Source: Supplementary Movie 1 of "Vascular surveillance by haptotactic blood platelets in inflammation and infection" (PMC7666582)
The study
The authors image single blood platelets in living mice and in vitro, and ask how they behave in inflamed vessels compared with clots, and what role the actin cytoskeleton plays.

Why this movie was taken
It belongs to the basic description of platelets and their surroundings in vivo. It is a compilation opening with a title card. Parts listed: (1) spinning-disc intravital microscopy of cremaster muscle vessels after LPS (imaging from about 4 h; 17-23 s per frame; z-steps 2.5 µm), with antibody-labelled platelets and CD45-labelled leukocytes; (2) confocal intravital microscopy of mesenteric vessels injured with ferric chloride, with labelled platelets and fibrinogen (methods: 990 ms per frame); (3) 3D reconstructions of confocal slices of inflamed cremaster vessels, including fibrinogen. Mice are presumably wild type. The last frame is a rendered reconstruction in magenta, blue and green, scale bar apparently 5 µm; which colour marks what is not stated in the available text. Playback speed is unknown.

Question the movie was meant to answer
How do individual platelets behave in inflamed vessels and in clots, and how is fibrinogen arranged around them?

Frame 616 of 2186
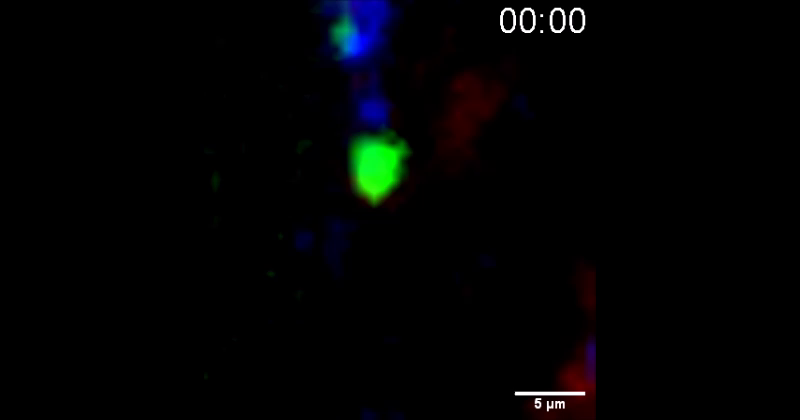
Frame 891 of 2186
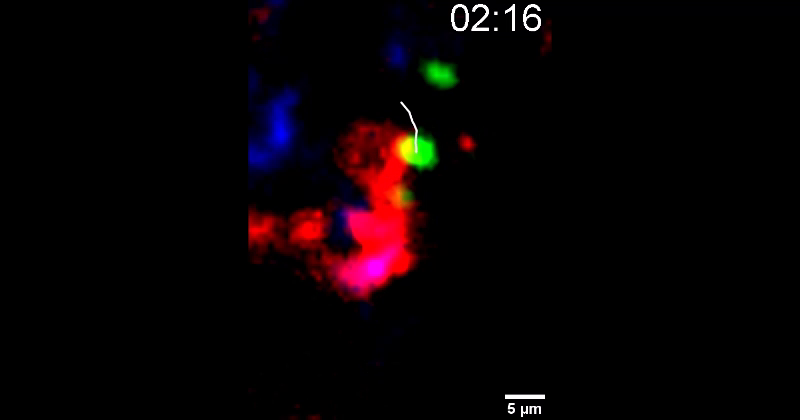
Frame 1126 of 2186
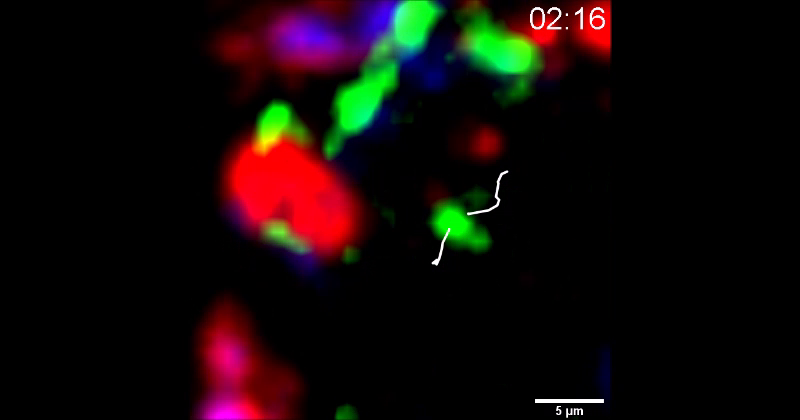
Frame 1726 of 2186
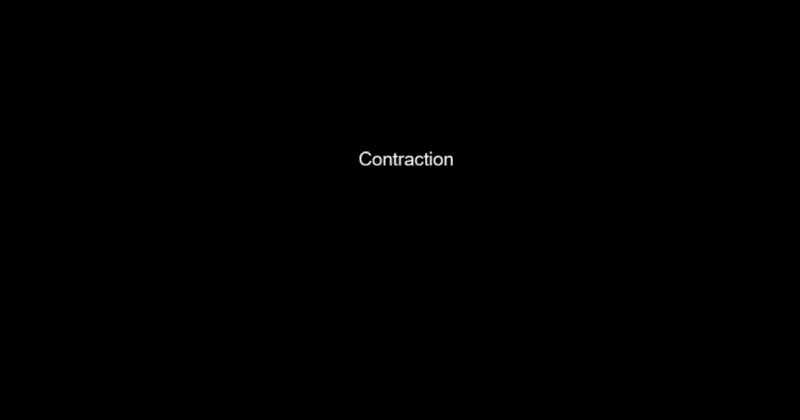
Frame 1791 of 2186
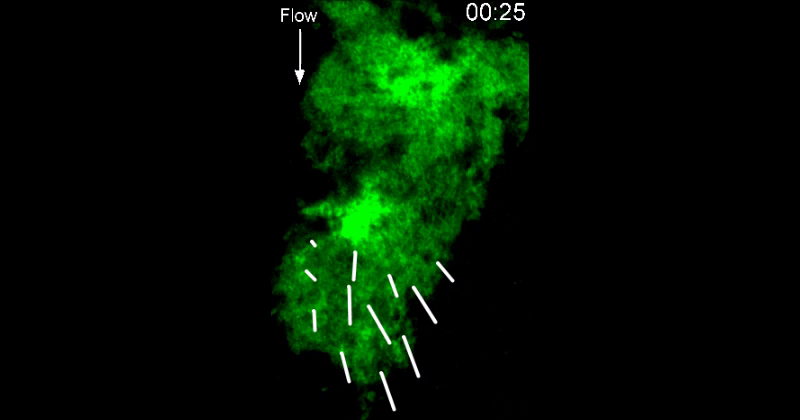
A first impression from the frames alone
A retreating leukocyte may carry off a small CD42-positive piece while the platelet body stays on the wall. Seen: at 02:16 and 03:07 a platelet signal overlaps the leukocyte's lower margin. By 08:13 the leukocyte has moved away and the platelet is exposed as an elongated body beside weak fibrinogen. A separate CD42 spot of about 1 µm lies at the leukocyte's trailing edge at 08:13, and a similar spot overlaps the leukocyte at 09:55. Inference: the leukocyte may have pulled off a membrane fragment, tether or microvesicle as the contact was stretched, or taken up a piece of the platelet. Established: activated platelets shed vesicles and bind leukocytes through P-selectin and PSGL-1. The notes describe only the anchored platelet. Confidence is low, because the spot could be a second small platelet or out-of-plane signal.

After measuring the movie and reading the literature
Departing leukocyte carries a small platelet-marked spot
In one filmed event in an inflamed mouse vessel, a white blood cell backs away from a stuck platelet with a small platelet-marked spot at its rear edge, but the spot may have come from a second platelet or fragment beside the first, and a small patch of white-cell stain seems to stay behind.

This rests on one event, and the decisive test, continuity through the original z-stacks, cannot be run on a published maximum projection.

A leukocyte in an LPS-inflamed cremaster vessel sits on a platelet held beside weak fibrinogen, then backs away. The first reader saw a small CD42 spot leave with it. The pixels support that. The clip is one recording shown twice; interleaving both passes gives 43 time points. From 06:48 to 12:28 a CD42 spot of 1.3-1.8 µm was linked at the leukocyte's lower rim at 18 of 20 time points. It rises with that rim (r=0.95 in y) while the platelet stays within about 0.3 µm. Against this, I picked the positions from peak lists, step-by-step correlation is weak (0.22 and -0.28), other green peaks lie inside the outline at 11 of 18 time points, and the spot jumps inward near the end. The shared path is therefore a trend.

The cause is untested. The reader's own refutation was a spot already separate before departure. A second CD42 peak beside the platelet is resolved at 8 of 11 time points from 02:33 to 05:40, but cleanly separate at only one (02:50, dim) and bridged at seven. A bright body appears there at 05:57 and is diffuse at 06:14. The anchored platelet shows no lasting loss of signal, in a test too coarse to see a small loss. I lean to a second small platelet, fragment or vesicle (about 0.45) over a piece torn from the anchored platelet (about 0.3).

The reader missed a red patch. The leukocyte draws out a CD45-positive neck whose signal dips at 07:39, partly recovers, and is gone from 09:38. A patch of about 2 µm stays beside the platelet, bright and isolated at four time points, then faint. Shed tail is the likely reading, as neutrophil fragments and stretched tails are reported at adhesion sites. Another cell or out-of-focus red is not excluded.

Fig. 1b prints this very crop for a different, migrating platelet; I found no report of the detachment in what I read. Vesicle exchange between neutrophils and platelets is known, nearest in PMC5116072. Movie 5 gave no repeat on sampled frames. What is left is one live example of a known kind of exchange. A two-way tearing of the contact remains possible, at about 0.15.

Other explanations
1. Piece or tether pulled from the anchored platelet (about 0.3). For: bridged signal at 7 of 11 time points before departure, neck drawn out, separation at 06:31-06:48. Against: dim peak cleanly separate at 02:50; no measurable loss (insensitive test).
2. A flowing platelet or part of one newly captured at 05:57 (about 0.12). For: sudden brightening, diffuse at 06:14. Against: a second peak was present before.
3. Unrelated spots linked by eye, or overlap in depth (about 0.1). For: maximum projection, other peaks at 11 of 18 time points, weak step correlation, 12:11 jump. Against: a single peak near the rim at six consecutive time points.
4. Red-to-green bleed-through: unlikely (under 0.03); bright CD45 regions have no green.
For the red patch: shed leukocyte tail is the likeliest reading, but a neighbouring CD45-positive cell, out-of-focus red, or a thin neck below the display floor is not excluded.
Uptake into the leukocyte cannot be told from a projection.

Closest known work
Nearest opened: PMC5116072 (passages). Platelet contact through P-selectin and GPIb makes neutrophils release vesicles that platelets take up; it says the reverse route in vivo cannot be ruled out and cites platelet microparticles entering neutrophils in arthritis. Same: material passing between the two cells. Differs: vesicle uptake shown in vitro. Left as new: only one live example of CD42 signal leaving on a retreating leukocyte.
PMC13694715 (passages): intravital neutrophil fragments (radius about 2 µm) and stretched tails at adhesion sites. Same as the red patch; on endothelium, no platelet.
PMC10431918 (passages): trapped, detaching neutrophil uropods; no platelet.
PMC10897202 (passages): neutrophil vesicles in endotoxemic cremaster vessels, release not caught live there.
PMC5826238 (passages): review; neutrophils bind, dissociate from and phagocytose activated platelets.
PMC3180459 and PMC11473597: abstract openings only.

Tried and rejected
Second pass as an independent repeat: it is a replay. Signal lost by the anchored platelet: too noisy and saturated. Step-by-step co-motion: did not support co-motion. First automatic spot finder picked a wrong object at 11:03, so positions were hand-picked from peak lists. Following the leukocyte after 12:28 in the overview: resolution too low. Automatic red-patch positions before 06:31 lie in the leukocyte body, and some later ones at the search-window edge (x=300-302), so position was not used as evidence. Blind linking against shuffled peaks, and a background value for the red patch, were not run.

